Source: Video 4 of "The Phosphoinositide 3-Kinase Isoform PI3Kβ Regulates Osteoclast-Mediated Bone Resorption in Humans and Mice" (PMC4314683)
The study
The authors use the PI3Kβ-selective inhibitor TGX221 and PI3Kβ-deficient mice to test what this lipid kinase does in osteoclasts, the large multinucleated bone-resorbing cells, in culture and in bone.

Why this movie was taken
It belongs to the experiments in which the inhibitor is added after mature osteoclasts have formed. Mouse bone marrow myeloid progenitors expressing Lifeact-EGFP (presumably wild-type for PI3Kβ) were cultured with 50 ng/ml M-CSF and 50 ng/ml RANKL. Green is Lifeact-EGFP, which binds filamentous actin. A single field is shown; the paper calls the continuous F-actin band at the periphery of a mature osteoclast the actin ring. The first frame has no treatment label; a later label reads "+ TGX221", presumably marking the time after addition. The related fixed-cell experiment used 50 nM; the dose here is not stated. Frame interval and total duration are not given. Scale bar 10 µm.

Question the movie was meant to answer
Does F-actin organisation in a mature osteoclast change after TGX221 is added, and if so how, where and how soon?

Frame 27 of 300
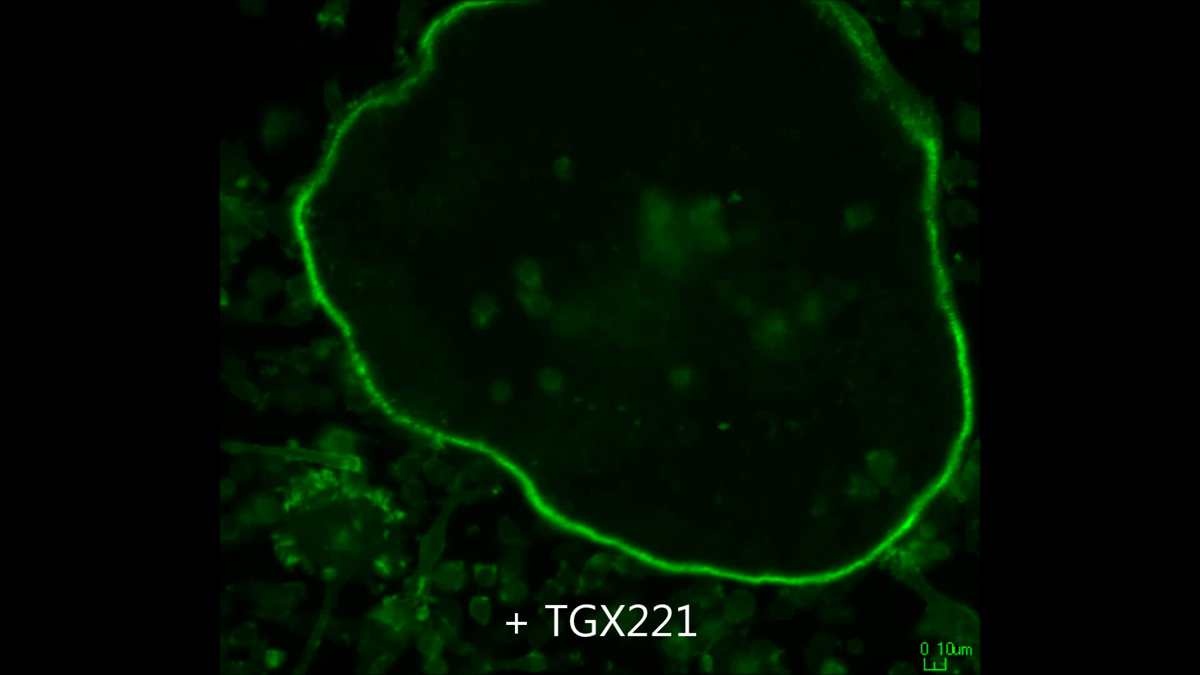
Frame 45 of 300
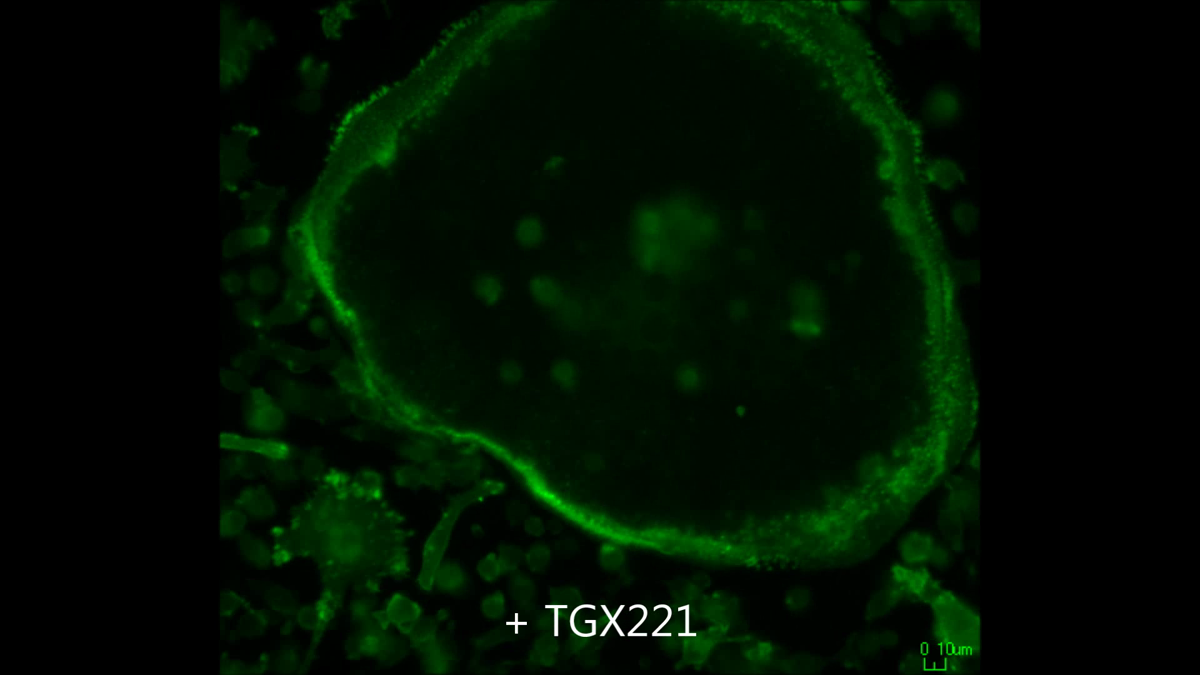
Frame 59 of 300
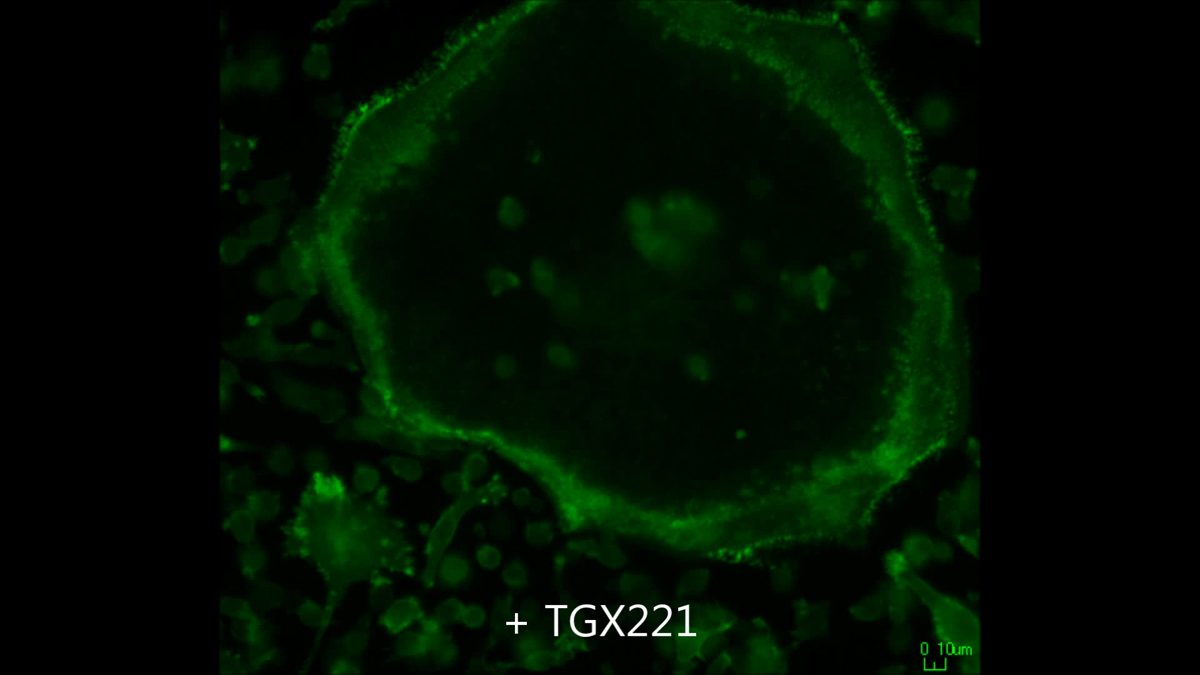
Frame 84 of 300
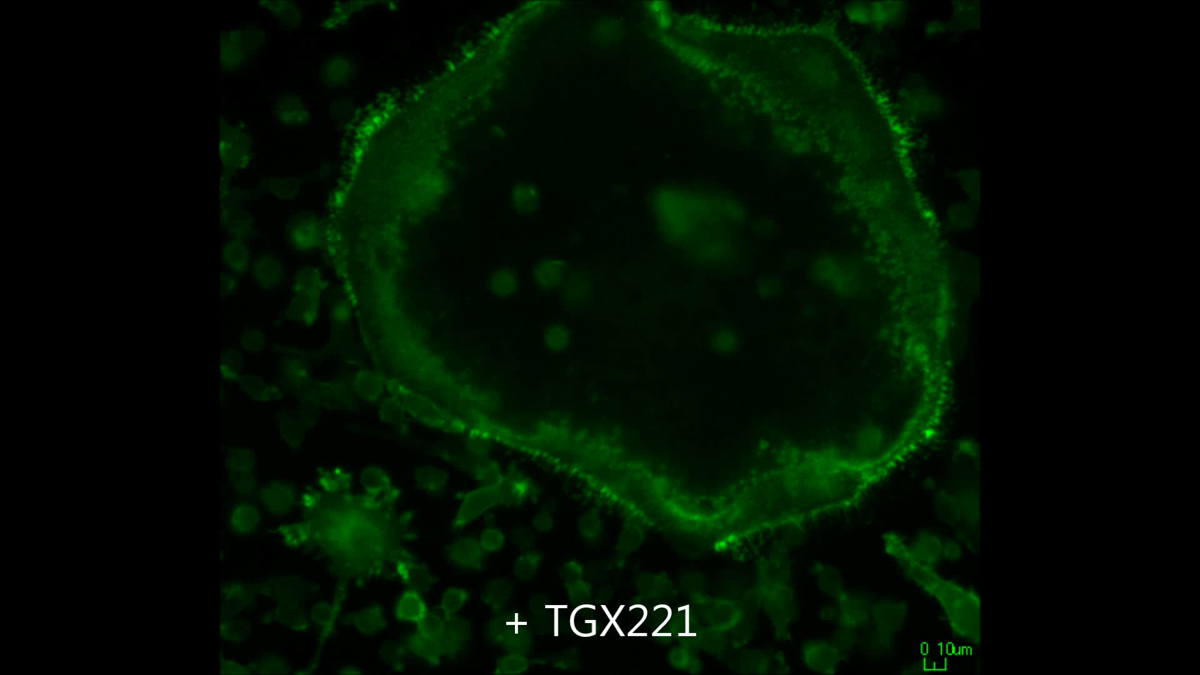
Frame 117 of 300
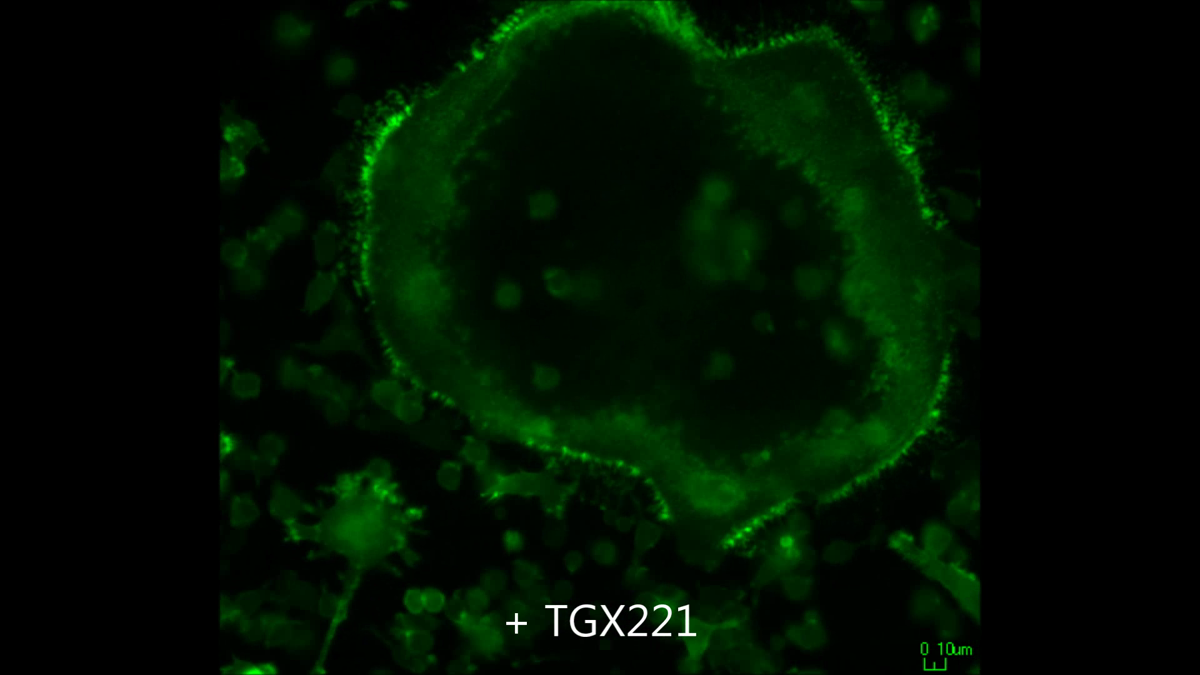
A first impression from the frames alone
Edge puncta and radial spikes appear as the belt moves away, suggesting a local swap of adhesion type. Frames: edge puncta line the early-loosening shoulders by frames 45-60. The concave flank, which keeps its belt longest, gains a row of short radial spikes only later, around frames 67-84. Established: podosomes and focal adhesions are distinct integrin structures and some cells can convert between them. Inference: belt actin leaving the membrane may let elongated adhesions form there, which would explain why the cell stays spread after losing its belt. Lifeact alone cannot separate adhesions from retraction fibres.

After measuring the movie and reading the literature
Dots and spikes appear where belt leaves edge
In one drug-treated bone-resorbing cell, actin dots and then short spikes appeared along most of the edge after the actin belt pulled away, and one corner of one vehicle-treated cell did the same, so the drug is not required; what the dots are is untested.

Two limits come first. Nothing in these files can identify the dots, because only Lifeact is imaged, and the test of whether each sector's dots are timed to its own belt loss did not support a tight link (rho 0.22, p=0.37).

A mature osteoclast in culture is bounded by a belt of podosomes. After TGX221, a PI3K-beta inhibitor, the belt leaves the edge piece by piece. The first reader noticed edge dots, then radial spikes, later on the concave flank, and suggested a local swap of adhesion type.

The observation holds in this one cell. Spot density at the rim rises from 0.36 to 2.37 per 100 px after belt loss, in 17 of 19 sectors. Dots follow belt loss in 16 of 19, by a median of five real images. The early shoulder loses its belt at frames 34-37 and gains dots at 41-45; most of the concave flank does so at 55-63 and 70-77, with spikes clear by 88-117. Three sectors run the other way, one on the concave flank. A looser threshold finds some spots earlier, and a bright belt can hide dots.

The vehicle movie is the useful comparison. Its cell keeps most of its belt, but at one corner the belt detaches at about frame 199. A bare lamella is seen, dots appear at 210-217, spikes by 228-245, and some dots are left outside as the edge retreats. So the sequence does not require the drug. This is one event, judged by eye; automatic counts there are small. Whether the drug changes the number or lifetime of dots was not measured.

Many dots persist: 57-76% are refound in the next image against 13-16% by chance. They are not fixed: on the left shoulder they slide inward with the edge (r=0.79), and on the right they drift outward while the edge is nearly still. Kymographs show faint lines outside the retreating row, as retraction fibres would leave, yet the right flank has dots with little retraction. Retraction-drawn attachments fit best; new focal adhesions, uncovered old attachments or leftover podosomes all remain possible.

The source text read says that rings resolve at once and fragment within hours; Figures 2 and 6 do not show this, and the authors' website data could not be opened. The nearest opened work, on a PAK4 inhibitor in THP-1 cells, proves a podosome-to-focal-adhesion switch with markers, and trailing belt segments are known to be unstable. What is left is a live order of events in one treated cell plus one drug-free event: a new case of a known kind. Paxillin or zyxin with Lifeact in untreated cells with belt gaps would settle identity.

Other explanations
These concern the identity or cause of the same structures and overlap, so they do not sum to one.
1. New focal-adhesion-like contacts, a true swap (first reader): about 30%. For: appear after belt loss in 16 of 19 sectors, many persist, radial shape, and sliding inward is known for adhesions at retracting edges (established knowledge). Against: no marker; no sector-timing correlation.
2. Retraction fibres, or old attachments uncovered: about 45%. For: inward edge movement on most of the cell; trailing lines; vehicle dots left outside. Against: right flank has dots with only 2-12 px edge movement (checks raw counts, 25, 33); vehicle dots first appear on a lamella edge. Attachments below the belt cannot be excluded.
3. Leftover or disordered podosomes at the edge: about 25%. For: paper describes peripheral patches in knockout cells; 3 of 19 sectors have dots before belt loss. Against: appear after loss in 16 of 19. Lifetime cannot decide, as real time is unknown.
4. Needs the drug: about 5%, against it one vehicle event. A quantitative drug effect on number or lifetime of dots is not excluded and was not measured.
5. Artefact (blending, focus, drift, filter masking): below 5% for existence of the dots; masking may inflate the before/after ratio.

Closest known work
Nearest opened: PMC6915307 (searched by terms): a PAK4 inhibitor reduces podosomes in THP-1 cells and induces peripheral focal adhesions, marked by zyxin and vinculin, called adhesion switching. Same: podosome loss with peripheral adhesions under a kinase inhibitor. Differs: monocytic cells, fixed, another kinase, identity proven.
PMC5979552 (opened by terms): trailing segments of the sealing zone or belt are less stable than leading ones. Same: local belt loss without drug. Differs: no edge dots in passages read.
PMC3900720 (opened by terms): Myo9b knockdown replaces belts with internal rings and patches. Differs: no edge spikes in passages read.
PMC1779809, PMC3457939: search listings only, not opened.
Source PMC4314683: ring loss under TGX221.
Left as new: the live order of events at the edge of one treated cell, and one drug-free event, without marker proof.

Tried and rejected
Texture-SD edge measure: contaminated by belt brightness and neighbours. First spot count: wrong length normalisation, so its densities are not used, only raw counts per sector. Loose boxes in vehicle did not separate the event from neighbours; a tighter box gave small counts. Drift: median image-to-image shift 0-0.2 px in four outside tiles, but the summed shift in a left tile reached about -10, -8 px and in a lower-right tile +4 px, which may be moving cells; small net drift is therefore not excluded and could add to dot movement. Fixed, immobile dots: rejected, as dots slide with the edge on the left. sd1 ends in whole-cell collapse, not comparable.

